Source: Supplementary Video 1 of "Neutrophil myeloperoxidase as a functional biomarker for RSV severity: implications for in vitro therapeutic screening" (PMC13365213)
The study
The authors grow human airway epithelial cells at an air-liquid interface on porous membrane inserts, infect them with GFP-tagged RSV or mock-infect them, and about 24 h later add purified neutrophils from adult blood to the basolateral side for 1 h, to study neutrophil migration and activation.

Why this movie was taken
It is the mock-infected control, which received buffer without virus; a companion movie shows an RSV-infected culture. Neutrophils are red (the dye is not named). Green is the channel used for GFP from the virus in the companion movie; no virus was given here, and the paper does not say what any green signal in this movie would be. Single panel, inverted Zeiss LSM 710 confocal, one image every 2 min for 1 h from the addition of neutrophils (30 frames). The legend mentions scale bars, but none is visible in the frames checked. Focal plane and whether the epithelial donor was a child or an adult are not stated.

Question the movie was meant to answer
Without virus, do neutrophils appear in the imaged field over the hour after they are added, how many, where, and how do they behave?

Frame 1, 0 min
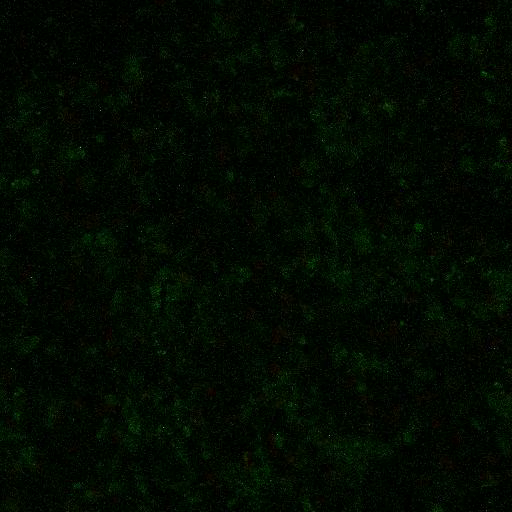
The airway epithelium here is a sheet of human cells grown with its apical side facing air and its basal side on a porous membrane. In such cultures, basal cells typically give rise to ciliated and mucus-secreting cells, and tight junctions seal the sheet against the lumen. Neutrophils added on the basal side mimic cells that have left the blood. To reach the airway side they must crawl through the pores and squeeze between epithelial cells, using adhesion molecules and following chemoattractants such as CXCL8. In an earlier RSV model of this kind, the epithelium grew on the underside of the insert and neutrophils were fed from above by gravity (PMC7406857); the orientation here is not stated. Infected epithelium is known to release more attractants, so this uninfected culture tests how much neutrophil entry occurs without virus.

At the start, the field holds no clear neutrophil population. Only after strong brightening does the neutrophil channel show faint, scattered specks, without the compact, bright outlines of cells in focus. They may be a few dim or out-of-plane neutrophils, or simply background amplified with the noise. The epithelium gives a weak, patchy signal in the GFP channel across the whole field. With no virus given, this is probably autofluorescence, for example from flavins, and the patches may reflect cell-to-cell differences in metabolism or height. One frame cannot show movement, and the unknown focal plane leaves open which side of the sheet is being viewed.

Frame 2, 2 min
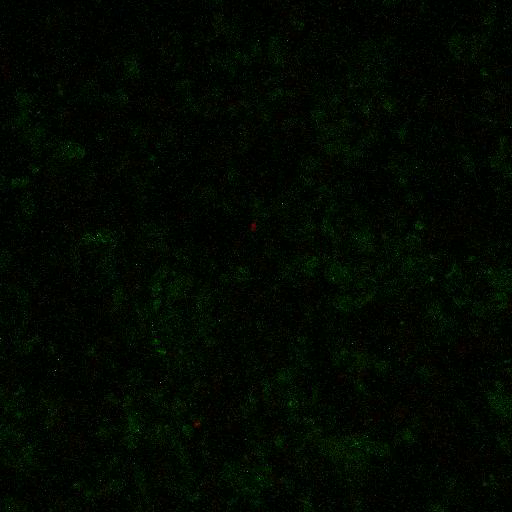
The first probable neutrophils have come into view: two compact, rounded signals in the neutrophil channel, well apart from each other, where none stood out at 0 min. Each is visible even without brightening, unlike the earlier faint specks. Nearly all of the strongest of those specks are gone, so most were probably background. One lies where one of these two neutrophils now appears, so that cell may already have been dimly in view.

Arrival within 2 min says little about crossing the epithelium. In other work, neutrophils crawl at roughly 10 µm per minute, and passage through pores and cell junctions usually takes much longer. These two more likely settled or drifted into the focal plane near the membrane, although a labelled fragment or early migration cannot be excluded. A single appearance gives no track, so their motility is unknown.

The epithelium's larger patches of GFP-channel signal keep their positions, which suggests a stationary sheet and fits the autofluorescence reading.

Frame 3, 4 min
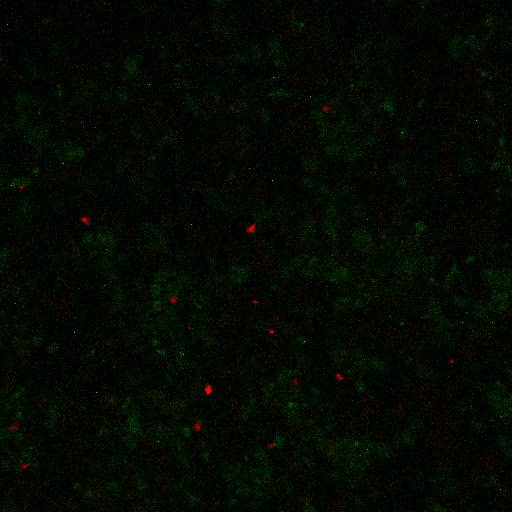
Neutrophils are now reaching the imaged plane in numbers: about fifteen signals are visible, up from two at 2 min, scattered singly across the field. Such a broad, nearly simultaneous arrival fits a population reaching the membrane by settling, drift or short crawling better than cells that have already crossed the epithelium. Settling would dominate if neutrophils sit above the membrane, as in a gravity-fed model of this type (PMC7406857), but insert orientation and focal plane are not stated here.

The two earlier neutrophils are almost where they were but brighter, so they are probably held by the membrane or neighbouring cells while more of each cell body enters focus. Their persistence makes passing debris unlikely. One now looks angular, perhaps from polarisation, though it is too small to be sure. The smaller, dimmer signals may be cells at other depths, parts of cells entering pores, or fragments.

The neutrophils show no clear preference for the epithelium's brighter patches, which remain in place. Entry into view therefore does not require virus.

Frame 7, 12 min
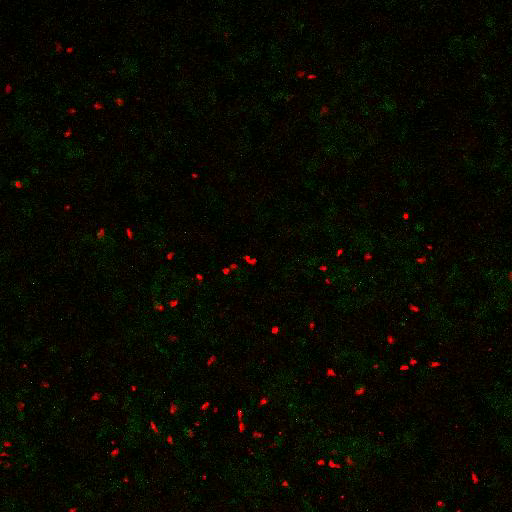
Neutrophils keep collecting at the imaged plane without virus, rising steadily from about fifteen at 4 min to about seventy-five now, with the largest step after 10 min. Several newcomers toward one corner of the field were faint at 8 and 10 min, which suggests cells entering focus from another depth. A small focus shift could add to the last jump, and crossing of the epithelium is still not shown.

Some neutrophils now appear to crawl. One that held its place until about 8 min then seems to move a few cell lengths, while others stay almost in place throughout, so "held" was too general for the early arrivals. The typical shift is about one cell length or less per 2 min, slow for free crawling. Elongated outlines fit polarised, crawling cells, though 2-min gaps make many identities uncertain.

Pairs and short chains are appearing in an uneven distribution, with close pairs about one and a half times as common as random scatter would give. Shared pores, local adhesion, neutrophil signals such as LTB4 or simply uneven delivery could cause this. The epithelium's GFP-channel patches hardly change, with no sign of a response there.

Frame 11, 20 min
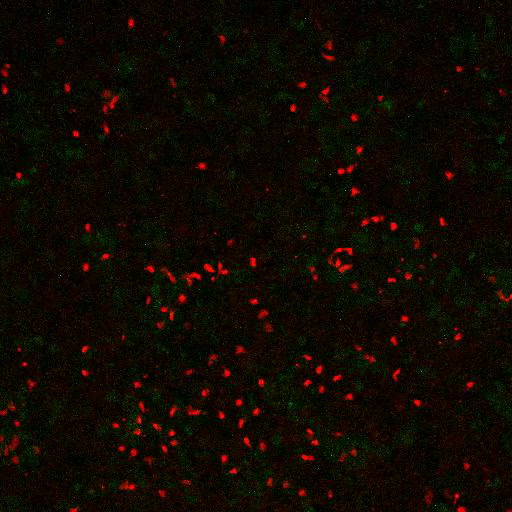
Neutrophils keep accumulating without virus, roughly doubling from about seventy-five to about 150. The rise is spread over the whole interval, so a single focus shift cannot explain it; supply from another depth continues to outpace loss from the plane. Many neutrophils change position and shape between frames, consistent with crawling, while one slightly blurred pair stays nearly fixed from 14 min, perhaps adherent or lodged in a narrow space.

The spacing is less and less like chance. A row of neutrophils persists in the same place while its members shift, suggesting a local feature such as an epithelial boundary or favoured pores. Nearby, scattered cells give way to an arc at 18 min and a ring of bent, elongated neutrophils about three cell widths across at 20 min. They may be squeezing around an epithelial cell or small dome, or clustering through signals such as LTB4. Entry into lateral spaces is thus plausible, though crossing is unproven. The epithelium's GFP-channel patches still show no response.

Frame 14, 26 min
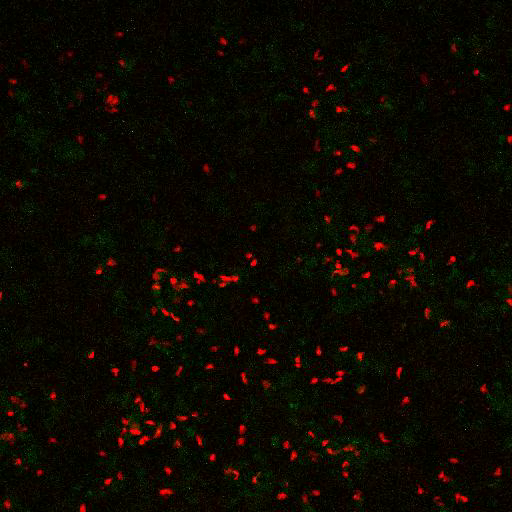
Neutrophils are now gathering into local groups more than filling the plane. Their number rises only modestly, to roughly 180, so arrival may be slowing or loss from the plane may be catching up. Near the middle of the field, the ring seen at 20 min collapses into a clump by 22 min, and by 26 min a larger, looser group surrounds that site. This weakens the idea of neutrophils lodged around one epithelial cell.

Bent neutrophils form new arcs at the end of the persistent row and in a second cluster by 24 min, and both remain at 26 min while their members rearrange. Crawling cells therefore probably pause or return at favoured sites, perhaps epithelial borders, folds or pores. LTB4-driven swarming is possible, but directed convergence is not clear.

Several clusters overlap or border brighter epithelial GFP-channel patches. By 24–26 min neutrophils lie over patches that were already bright before they arrived more often than nearby positions would predict, a preference absent in the first minutes. The patches may mark tissue relief, weaker sealing or a different cell state; the movie cannot say which.

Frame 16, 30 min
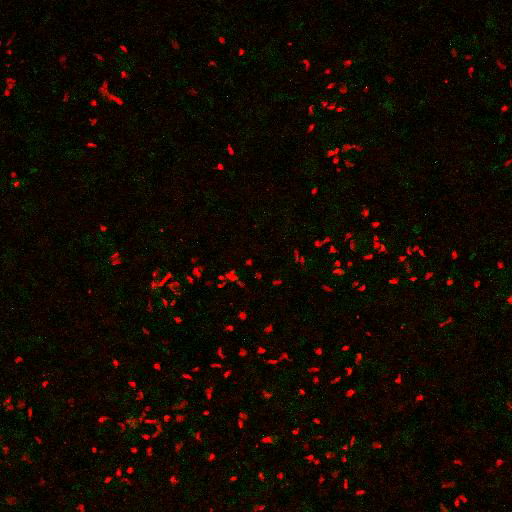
Neutrophils turn over within established gathering sites while their total climbs slowly, from about 180 to roughly 210. Arrival still exceeds loss from the plane, though by far less than before 20 min, and much of the visible change is redistribution. The group at the end of the row remains, but its open arc becomes a crowded knot with one long neutrophil lying across it by 30 min. Bent neutrophils form broken rings at several other sites, and a loose scatter above the central cluster tightens into a small group.

Recurring open-centred rings favour neutrophils following the edges of epithelial domes, folds or gaps. Sustained LTB4 swarming would more likely pack the centres, although brief local signalling could still tighten a group. Between these sites, many neutrophils stay single and elongated, and probably still crawl. The epithelium's weak GFP-channel patches show no matching change, so the regrouping has no visible epithelial counterpart.

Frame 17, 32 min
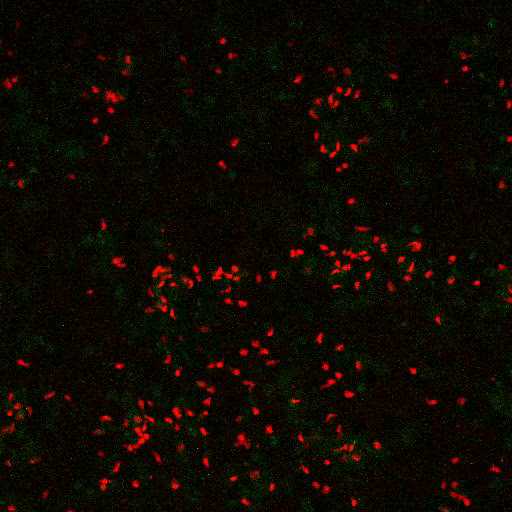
Neutrophils keep regrouping at the same sites without virus, while their total stays near 210, within counting error. The groups change form in opposite directions within 2 min. The compact upper cluster loosens, and its cells now join the neighbouring row in a wide, broken curve. The crowded knot at the end of the persistent row opens into an arc again. Elsewhere, a broken ring gives way to a dense, slanting chain, and neutrophils now line up across the formerly open middle of the central cluster.

Such rapid filling and opening means the 30 min note leaned too far toward neutrophils tracing fixed epithelial edges. The sites persist, but cells also enter their centres, so brief LTB4 signalling, local adhesion and shared pores all remain possible.

Several solitary neutrophils barely move while others shift or change shape, so motility probably differs between cells. The epithelium's GFP-channel patches again show no clear response, and crossing remains unproven.

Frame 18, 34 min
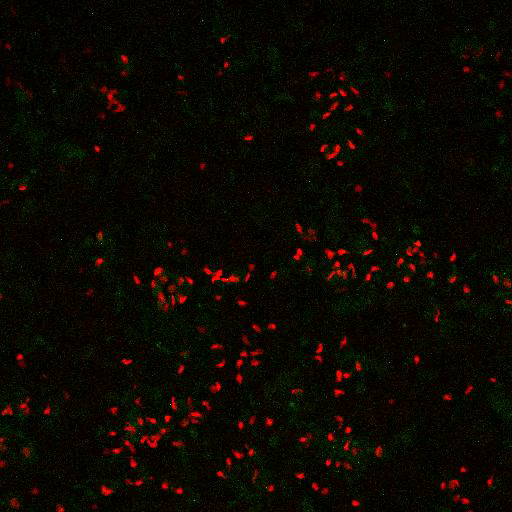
Neutrophils keep exchanging positions within the same gathering sites, with the total still near 200. The central cluster reopens: the line of cells that filled its middle at 32 min is gone, and neutrophils now curve around its lower side. The wide curve beside it tightens into a compact group. At the left end of the row, the arc closes into a ring with dimmer cells inside. Those cells may lie at another depth, as expected if the tissue is domed or neutrophils are moving into it.

A few neutrophils near the upper margin dim almost in place. The background of the whole field dips at this moment too, in both channels and as part of a regular 8-min cycle, so the dimming is not good evidence that cells are leaving the plane.

Below the row, a loose scatter becomes a short column, while a nearby clump separates, so contacts appear brief. This favours repeated visits to shared sites over sustained swarming. The epithelium's GFP-channel patches remain essentially unchanged.

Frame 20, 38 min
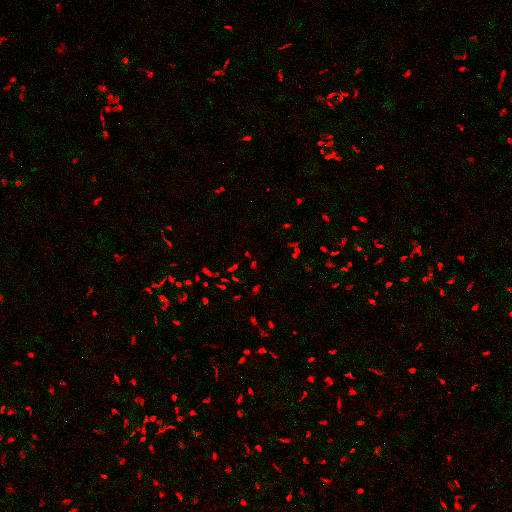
Neutrophils are splitting and merging their groups within 4 min, so membership stays fluid although the gathering areas persist. In the upper cluster, a loose column separates around 36 min. Its lower part packs tightly around the arc already present at 34 min, and by 38 min its upper part tightens into a small ring. The ring at the left end of the row does the reverse, opening until its cells nearly join the row, while the central cluster spreads out. Short-lived local cues such as LTB4, or changing adhesion, could explain opposite changes at neighbouring sites; one field-wide attractant fits less well.

More elongated, probably crawling neutrophils occupy the sparse upper area, and the total rises slightly to about 225. Signals near the upper margin return to their earlier brightness, so those neutrophils had not left. Two thin, dim neutrophils below the row barely move after 36 min; they may be in narrow spaces or only partly in focus. The epithelium's GFP-channel signal shows no clear response, and crossing remains unproven.

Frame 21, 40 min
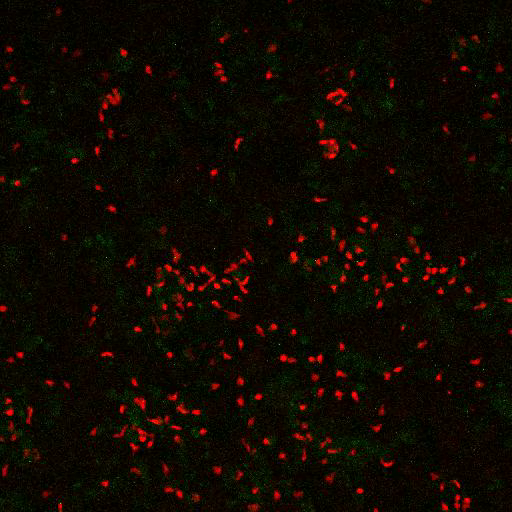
Neutrophils continue to exchange neighbours within the same gathering areas, with no clear change in total from about 225 at 38 min. At the persistent row, the string of cells becomes a branching, crossing network, and the small ring beneath its left end breaks into dimmer, blurred cells. Those neutrophils are probably partly above or below the plane, as folded tissue or entry into spaces would produce, but this does not show crossing.

In the upper cluster, the lower pack becomes a tight, curved group around a dimmer centre, while the curved group in the central cluster disperses. These opposite changes again fit local contacts and cues better than one field-wide signal.

The two thin, dim neutrophils below the row are no longer recognisable in place, so any confinement was brief, or they left focus. A few solitary cells stay almost fixed while most shift, so motility still differs. The epithelium's GFP-channel patches show no clear response.

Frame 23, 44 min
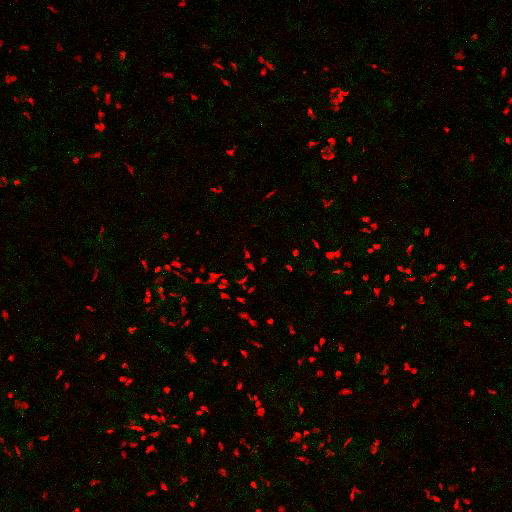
Neutrophils rebuild a ring at a site they have ringed before, while two other small groups stay put. At the left end of the persistent row, the crossing network breaks up by 42 min, leaving a bright arc. By 44 min a dimmer, broken ring about five cell widths across lies beneath a brighter, continuous band of neutrophils. Its return at roughly the 34 min site favours a lasting local feature, such as a dome, fold or gap. Its dimness suggests cells at another depth, though not that they have crossed.

In the upper cluster, both tight groups open into small rings at 42 min and are compact again by 44 min without leaving their places. My emphasis on brief contacts therefore fits these two less well: they may mark sustained adhesion, favoured pores or a local LTB4 source.

Elsewhere, the lower-left clump spreads and a short chain forms nearby. The total shows no clear change, and the epithelium's GFP-channel patches show no response.

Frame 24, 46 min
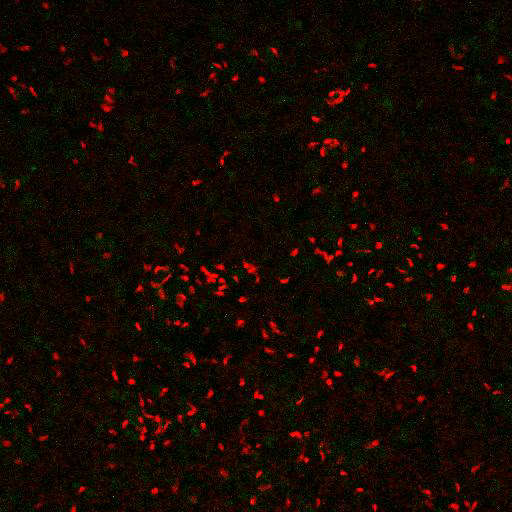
Neutrophils undo the wide ring at the left end of the persistent row within 2 min, while the two small upper groups reopen in place. At the row, the bright band breaks into separate clumps. A narrow loop, partly outlined by a long, thin neutrophil, now lies near the old ring's upper edge, and a few cells remain along its lower edge. Neutrophils this stretched are probably crawling or squeezing along a surface or gap. Because the ring's size changes so much, the 44 min case for one lasting dome or fold is weaker; changing contacts between cells could also produce it.

The upper groups, open at 42 min and compact at 44 min, are a ring and an arc again. Their fixed positions suggest small local anchors, such as pores or adhesive spots, although whether the same cells stay is unclear.

The lower-left clump tightens into a branching cluster, and the short chain near it disperses. The total shows no clear change, the epithelium's GFP-channel patches show no response, and crossing remains unproven.

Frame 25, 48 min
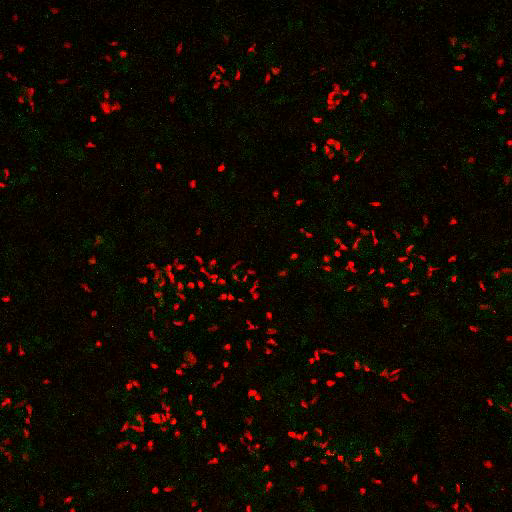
Neutrophils gather more tightly at several separate sites while the spaces between empty, with no clear change in total, so redistribution within the plane probably explains more of this step than new arrival. Near the upper margin, two loose scatters each draw into a small group. To the lower right, formerly scattered cells now lie in two broken chains, and the area between them and the central cluster is nearly bare. Local cues such as LTB4, or shared tissue relief, could produce this; 2-min gaps hide the individual paths.

At the persistent row, the long, thin neutrophil's loop is gone. The clumps loosen into mostly separate cells, with an open curve at the right end and dimmer neutrophils at the left, probably at another depth. The lower-left cluster divides into a dense clump and a small, angular ring.

The two small upper groups change shape but keep their places, strengthening the case for local anchors. Several solitary neutrophils also stay fixed. The epithelium's GFP-channel patches show no clear response.

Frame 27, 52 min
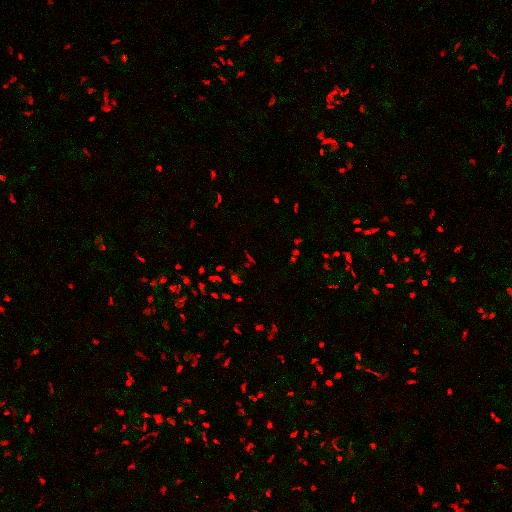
Neutrophils loosen several of the groups they tightened at 48 min, with no clear change in total, so that gathering was brief. Near the upper margin, the small middle group stretches into a slanting band by 50 min, and the upper-left clump sheds cells by 52 min. The central cluster divides instead: its middle clears at 50 min, and by 52 min two open-centred groups lie side by side, one framing a brighter epithelial GFP-channel patch. A raised or tightly sealed spot could hold them at its edge, but earlier rings filled again. Across the field neutrophils still lie over brighter patches more often than chance would predict, so general avoidance is unlikely.

In the sparse area above the row, two probable single-cell tracks advance one to three cell lengths per 2 min in different directions while a neighbour stays fixed. That suggests active crawling without one shared attractant.

Both upper groups right of centre keep their places, though the lower flattens and opens, so a local anchor remains likely at each. Dim neutrophils beneath the row probably lie at another depth. Crossing remains unproven.

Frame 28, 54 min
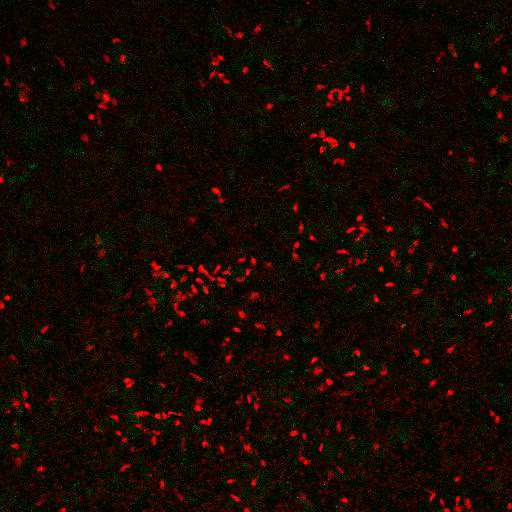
Neutrophils again swap neighbours within lasting gathering areas, with no clear change in total. At the persistent row, cells that were mostly separate at 52 min now touch in a dense, branching network, with a bent arm at its left and a small loop at its right end. In the central cluster, the two open-centred groups break up and a compact, star-like clump forms above them. Cells now lie closer to the brighter epithelial patch that one group framed, in line with the wider tendency to gather over such patches.

The lower-left cluster stretches partly into a straight file, as neutrophils following an edge or one another might.

Both small upper groups keep their places, one opening into a clear ring. Several solitary neutrophils also stay fixed.

The neutrophil-channel haze that strengthens now is the peak of a background cycle that recurs every 8 min across the whole field and in both channels, so it does not show neutrophils building up outside the plane or crossing.

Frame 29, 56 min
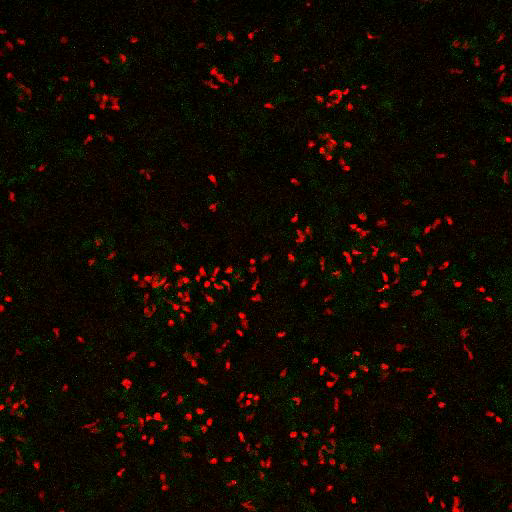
Neutrophils now break longer files and networks into small rings and rosettes, with no clear change in total. At the persistent row, the branching network separates into a rosette on the right and a crowded group on the left, with a dim, hollow loop beneath it. Below the row, a faint, loose arc becomes a tight ring, about three cell widths across, with a neutrophil inside, and the lower-left file gives way to two open groups. Short-range contacts or local LTB4 could draw cells together this quickly. Shared edges or pores could also shape the rings, but the occupied centre argues against a simple obstacle there.

The upper small group keeps its ring while the lower opens into a rosette in place, again fitting local anchors. Several solitary neutrophils stay fixed.

The background haze falls again across the whole field, as its 8-min cycle predicts, and the count of neutrophils does not fall with it, so no out-of-plane population has cleared. The epithelium's GFP-channel patches show no clear response, and crossing remains unproven.

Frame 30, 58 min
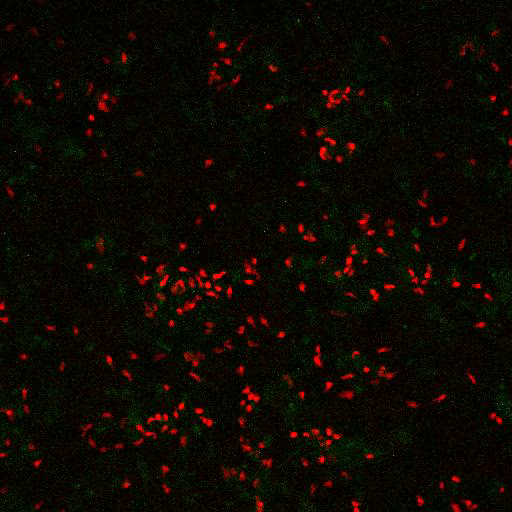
Neutrophils end the hour still regrouping, with no clear change in total. The lower-left open groups give way to a bright, curved chain joined to a dimmer oval of bent cells about seven cell widths long. Its empty centre fits neutrophils following the edge of a dome, fold or gap, but earlier rings rarely lasted. The nearby tight ring loses its open shape and becomes an irregular clump within 2 min, so that ring was transient, as short-range contacts or brief LTB4 signalling could produce.

The row's rosette merges into a crowded network, while the central cluster breaks into small files and curved groups. Both small upper groups keep their places, the lower opening into a broken ring, which again favours local anchors. Several solitary neutrophils barely move.

Without virus, then, neutrophils reach this plane in numbers, mostly within about 26 min, and many remain motile. The epithelium's GFP-channel signal has not brightened overall, but its patch pattern has slowly rearranged over the hour, with some early patches fading and others strengthening; slow tissue movement or a small change of plane could do this. Neither crossing nor activation is shown, and whether RSV alters this behaviour needs the infected companion.

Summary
Airway epithelium forms a sealed barrier on its porous support. Neutrophils added on the basal side must crawl through pores and between epithelial cells to reach the airway side. Here, without virus, no clear neutrophil population is visible at 0 min. Two appear at 2 min, about fifteen at 4, seventy-five at 12 and 150 at 20. The rise then slows, to about 180 at 26 min and 225 at 38, with a near-plateau around 240 afterward. The earliest arrivals probably settled, drifted or crawled a short way into the focal plane; in a related model neutrophils are fed onto the membrane by gravity (PMC7406857), but the orientation here is not stated.

Many neutrophils are elongated and change position, as crawling cells would, while about a quarter barely shift in any 2-min step. From about 20 min they form rows, arcs and rings, then clusters that repeatedly tighten and open within minutes. Members rearrange, but several gathering sites persist to 58 min. Local contacts, brief LTB4 signalling, shared pores and tissue relief could all contribute. The epithelium's weak GFP-channel signal, probably autofluorescence, does not brighten, though its patches slowly rearrange. An 8-min rise and fall in background across the field is not a cell response.

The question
Yes: without virus, neutrophils appear within 2–4 min, build up mainly by about 26 min, and reach roughly 240 late in the hour. They occupy most of the field unevenly, dense along the row and in the central and lower clusters, sparse between the upper groups. Many probably crawl, some stay put, and groups form and dissolve.

The movie answers this partly. Presence, approximate number and lateral distribution are clear. Overlapping cells blur counts by perhaps a tenth, 2-min gaps hide most tracks, and the unknown focal plane leaves crossing unproven. In related work about 5% of added neutrophils crossed mock-infected epithelium in 1 h (PMC7406857). Activation cannot be judged. The RSV companion, counted the same way, also shows its first neutrophils within 2–4 min and ends near 350, but one field per condition cannot show that virus caused the difference.

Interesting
1. Neutrophils occupy a small upper-left group from 20 min and two upper groups right of centre from about 32–36 min. The latter two are centred within a cell width throughout and leave ring-shaped footprints two to three cell widths across. Favoured pores, adhesive spots or weak barrier sites could anchor them. In a related airway model, neutrophils cluster on the basal side before breaching as groups (PMC5557980), so these may be entry sites, which is a guess. Imaging in depth with membrane and junction stains, plus cell-free inserts, would test it.

2. Neutrophils come to lie over brighter epithelial GFP-channel patches: from about 24 min they do so more than nearby positions predict, and by 40–58 min about 40% lie over the brightest quarter. The excess is modest but steady; whether relief, sealing or cell state explains it is unknown. Staining for junctions and cell types would help.

3. Elsewhere neutrophils form short-lived open rings. They may follow domes or gaps, or cluster through contacts and signals. Their rapid filling makes fixed edges alone unlikely. Faster volumetric imaging with LTB4-receptor (BLT1) or integrin blockade could test this.

4. Some solitary neutrophils stay almost fixed while neighbours move. They could be adherent, lodged in pores or damaged. I am moderately sure of the difference, because identities are uncertain between frames. Sparse labelling, faster tracking and a viability dye would test it.

